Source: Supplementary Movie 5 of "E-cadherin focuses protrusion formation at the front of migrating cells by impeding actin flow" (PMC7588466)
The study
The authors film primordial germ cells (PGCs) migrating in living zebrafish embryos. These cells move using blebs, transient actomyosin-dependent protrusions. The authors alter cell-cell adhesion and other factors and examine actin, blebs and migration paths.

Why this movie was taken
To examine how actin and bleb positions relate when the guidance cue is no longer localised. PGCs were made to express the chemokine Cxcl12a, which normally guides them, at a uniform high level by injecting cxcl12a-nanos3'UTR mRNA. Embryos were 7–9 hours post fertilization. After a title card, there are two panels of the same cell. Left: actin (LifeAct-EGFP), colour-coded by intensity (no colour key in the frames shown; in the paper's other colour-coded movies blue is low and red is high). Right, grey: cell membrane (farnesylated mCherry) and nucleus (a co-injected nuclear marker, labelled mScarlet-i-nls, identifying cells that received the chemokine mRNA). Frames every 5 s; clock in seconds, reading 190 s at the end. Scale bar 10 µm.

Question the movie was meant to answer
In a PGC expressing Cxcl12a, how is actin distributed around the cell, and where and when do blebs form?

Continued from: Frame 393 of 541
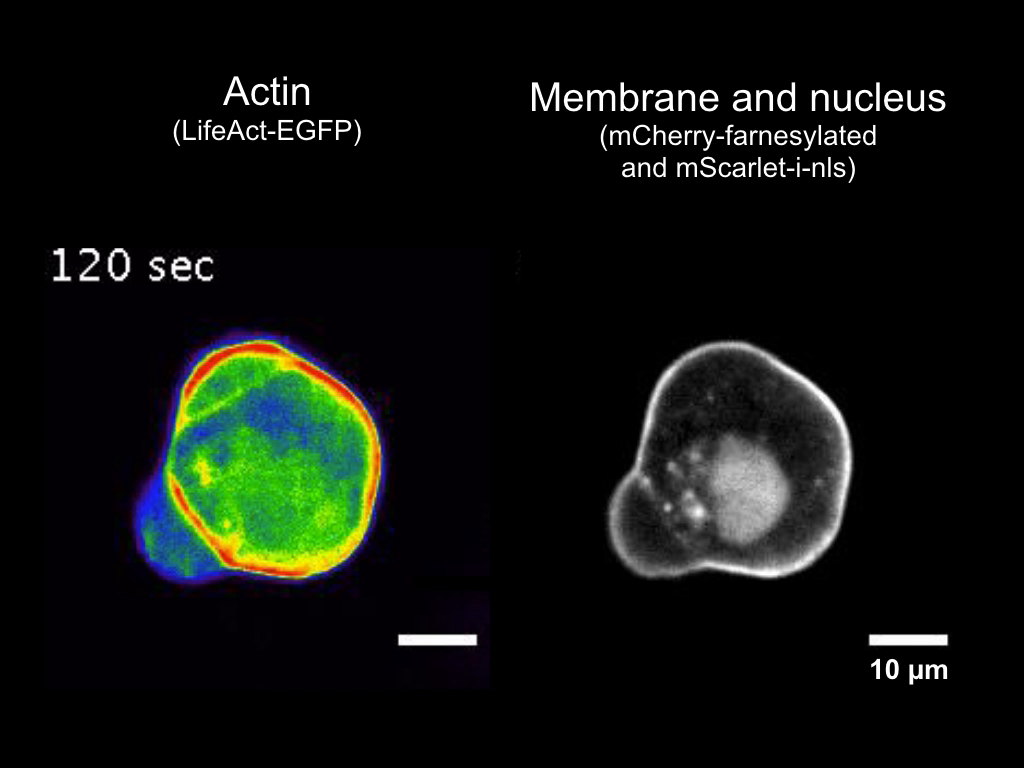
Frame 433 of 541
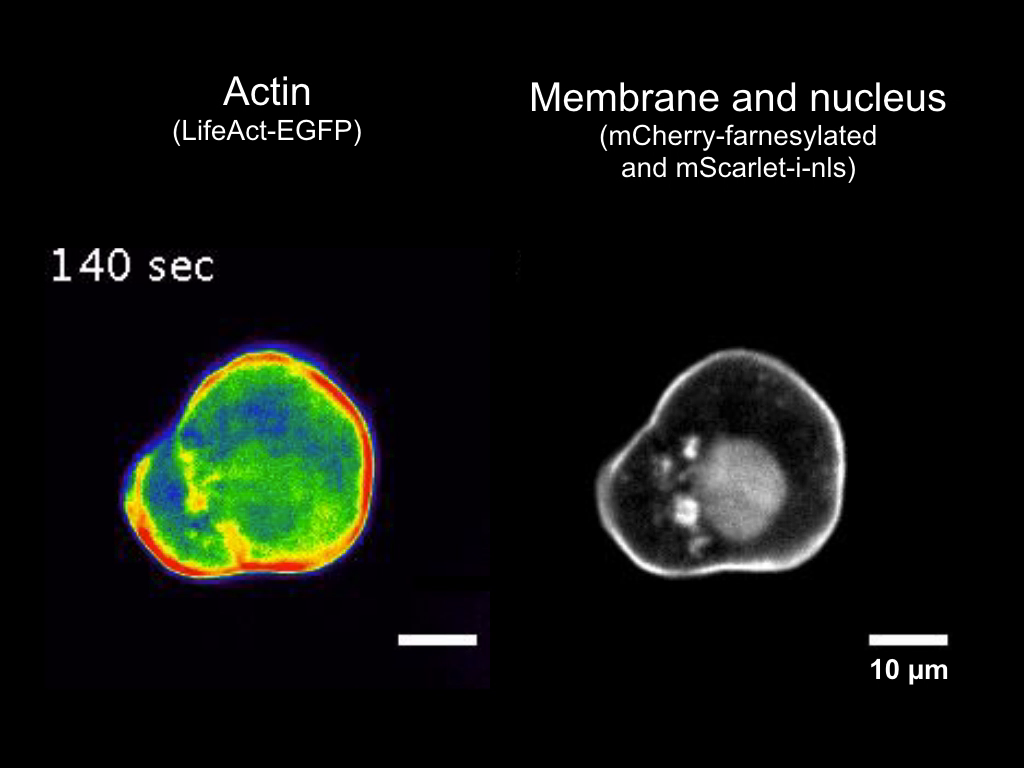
The germ cell is building a new cortex under this bleb and pulling down the old one faster than before. The faint flecks become a thin rim by 125 s and a dense one by 130 s, with the flank toward the fourth bleb remaining weakest. The bleb's original tip stops and draws in by about 1 µm by 140 s, while that weakly covered flank advances about 2 µm. The bleb thus swings sideways toward the fourth, again with new cortex on the older side and expansion at the barer end. The far side and the fourth bleb's former edge draw in slightly, so some volume probably still flows this way.

The old cortex at the base thins at 130 s, opens mid-span at 135 s, and by 140 s leaves two thick stubs. Thinning followed by clumped ends suggests disassembly weakened a tense band until it tore and recoiled, though actin patches already beside it may exaggerate the clumping. The break came after the bleb had inflated, so it did not start it. The fourth bleb's strand is also gone by 135 s.

At 140 s the bleb's outer edge shows doubled actin and a blurred membrane, perhaps a small secondary detachment.

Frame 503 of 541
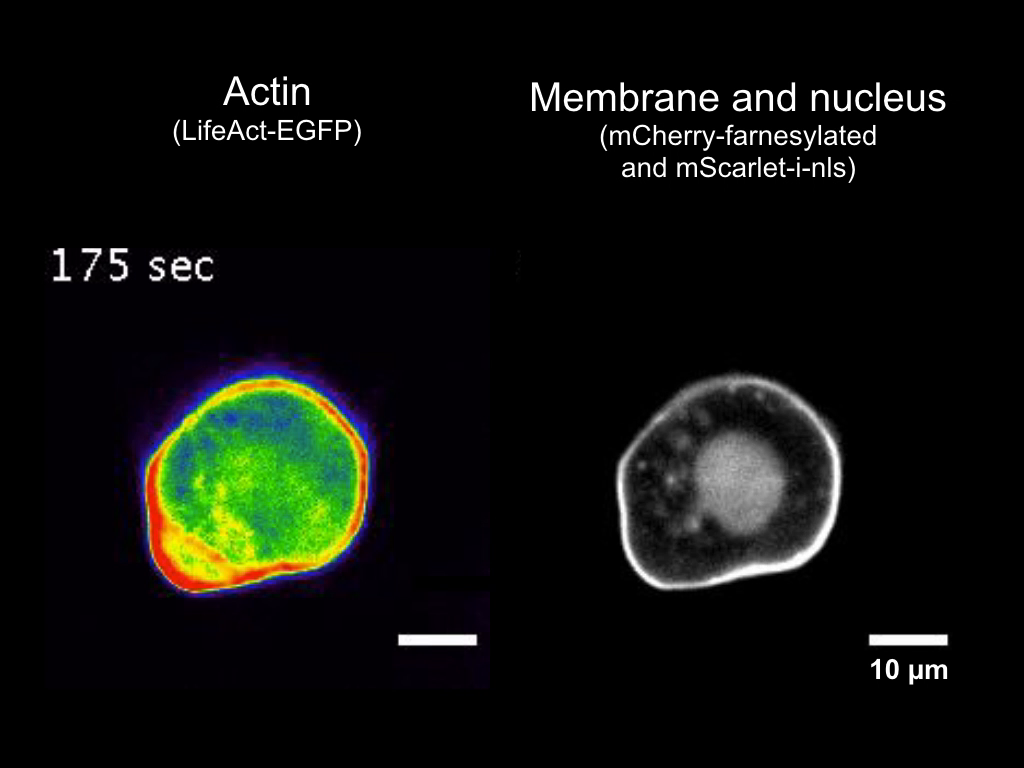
The germ cell blebs again next to its latest site, through the thick cortex it had just rebuilt there. A dim, blurred bulge shows by 150 s on the dense lower flank, probably entering from outside this optical section, and stands about 3–4 µm high by 160 s. The actin beneath stays dense and unbroken to 170 s, again favouring membrane detachment. LifeAct patches appear inside by 160 s and fill the bleb by 165 s, probably partly because its sloping edge is seen face-on.

The previous bleb's possible secondary detachment does not grow; its doubled actin becomes one thick layer by 145 s. Its old-cortex stubs shrink to scattered spots, and its former edge draws in by about 1.5 µm by 165 s while the cell's upper side draws in by less than 1 µm. This fits contraction absorbing the bleb and feeding its small neighbour.

At 175 s the new bleb has a sharp, dense rim, only a weak band remains at its base, and the upper side lies about 1.5 µm further in. All this appears in one 5 s step, together with a new pattern of internal membrane compartments, so the optical section has probably shifted. Neither the rim's assembly nor the band's loss can be timed here, and that last inward step is not good evidence of contraction.

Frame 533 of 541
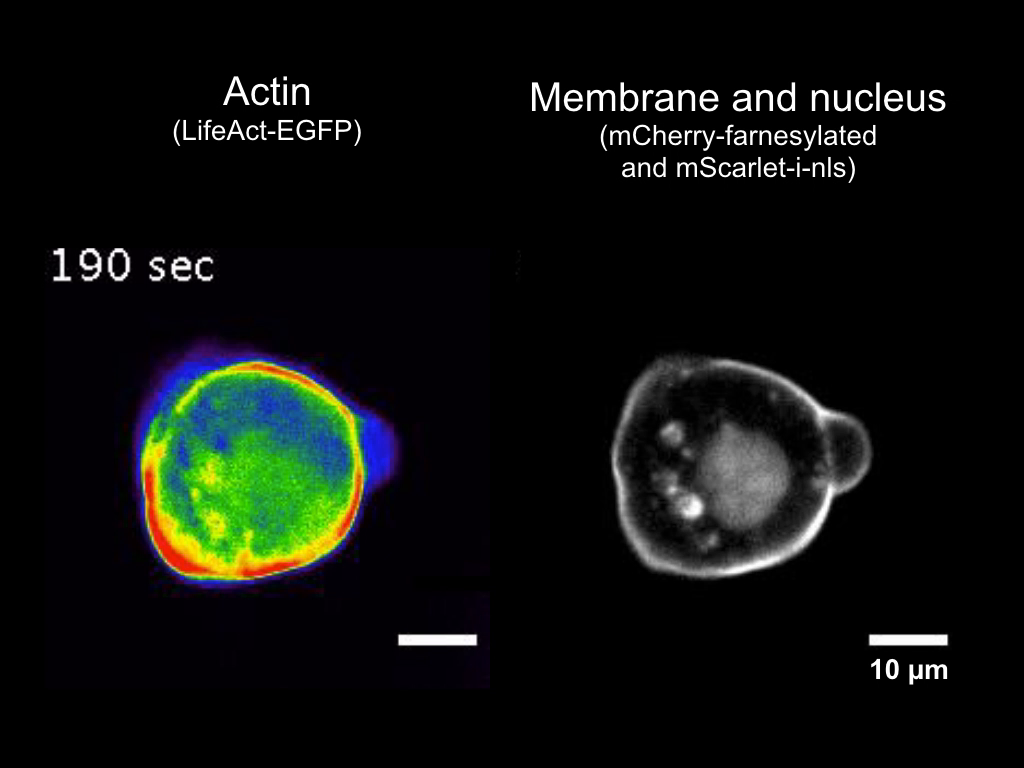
The germ cell ends the recording with two blebs on different sides at once, the clearest sign here that it has no single front. After a quiet spell to 180 s, a faint bulge at 185 s, probably entering from outside this optical section, becomes a rounded bleb about 5 µm high by 190 s, roughly opposite the densest cortex and where the second bleb had ended. Low LifeAct within it and no actin rim show that it is young. The actin at its base is thinner but continuous, again favouring membrane detachment.

At 190 s membrane also stands about 3–4 µm off one of the thinnest cortical stretches, where the first and fourth blebs had been. The actin left beneath is fragmented at one end, so a local break is plausible here, though tearing could have followed detachment. The internal membrane compartments seen until 170 s return in this last frame, so the section has probably moved back. Neither bleb was present in the similar section at 170 s, so both are new, but the second may have begun before 185 s out of view.

That same comparison shows that the sixth bleb's old cortex, dense at 170 s, has dissolved into diffuse actin by 190 s and the neighbouring concavity has rounded out, consistent with that bleb joining the body.

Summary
The germ cell's cortex repeatedly releases its membrane, refills the resulting bleb with new cortex and dismantles the old one. The contraction-driven pressure behind this is known from other work, and myosin was not imaged. A bleb present at the start gained an actin rim by 5–10 s, while a second spread around the perimeter until about 30 s. A third rose on the roughly opposite side at 40–55 s and had a dense tip by 70 s. A fourth followed beside it at 80–85 s, another reused the third's site at 110–120 s, and a smaller one formed next to that at 150–165 s. By 190 s the cell was blebbing on two separate sides.

Young blebs held little LifeAct, and rims usually appeared within about 5–15 s. Nearly all outward growth came before a rim was visible, so the new cortex probably holds blebs rather than halting them. The abandoned cortex persisted longer, then thinned, frayed or tore. Most blebs were absorbed into the body rather than retracting. The cell's centre wandered a few micrometres and ended less than 2 µm from its start, so there was no sustained advance.

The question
The movie answers partly. In this cell, actin lines most of the perimeter, with dense stretches that shift, and no stable actin-rich front appears. In the paper's control movie of a migrating cell, LifeAct at the rear edge is about a third of that toward the front, and blebs form at the front. Here blebs arise successively on different sides, sometimes over dense cortex and finally also over thin cortex. Frames 203 (25 s), 293 (70 s), 393 (120 s) and 533 (190 s) show this, with two sides active together in the last. Blebbing is not evenly random, however: from 40 to 175 s it stayed largely on one side, and about a quarter of the perimeter, on the side nearest the nucleus, never blebbed in this section. Normal germ cells also pass through apolar phases with protrusions in all directions (PMC8260996). One cell, one optical section that apparently shifts at 175 and 190 s, and no matched control cannot show that uniform Cxcl12a causes this pattern. Sizes rest on the movie's own scale bar, which makes this section about twice the area of the control cell's.

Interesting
First, blebs often rise over dense, continuous cortex (120 s), so local membrane detachment, rather than cortical rupture, may choose the site. Confidence is moderate, because small or out-of-plane tears would be missed. Fast volumetric imaging of actin, myosin and membrane–cortex linkers such as ezrin, plus local linker strengthening, would test it.

Second, the old cortex outlasts the formation of its replacement, by about 30 s for the third bleb, and one band opens mid-span at 135 s. Disassembly may weaken a tense band until it tears. The delay is well supported here; tearing is less certain. Laser cutting and mild inhibition of cofilin or myosin could separate disassembly from tension.

Third, blebbing travels and returns. The second bleb, the passage from third to fourth, and the fifth's flank (115–140 s) all advance the same way around the cell, with expansion at the barer end, like the circus movements of isolated zebrafish prechordal plate cells (PMC2994655). Every bleb after the third lies on ground that earlier blebs had used. Recently built cortex may attach weakly to membrane, giving a short-lived local memory. Confidence is low, because there are few events in one plane. Mapping bleb positions and directions in many cells against randomised sites, while imaging ezrin recovery, would test it.

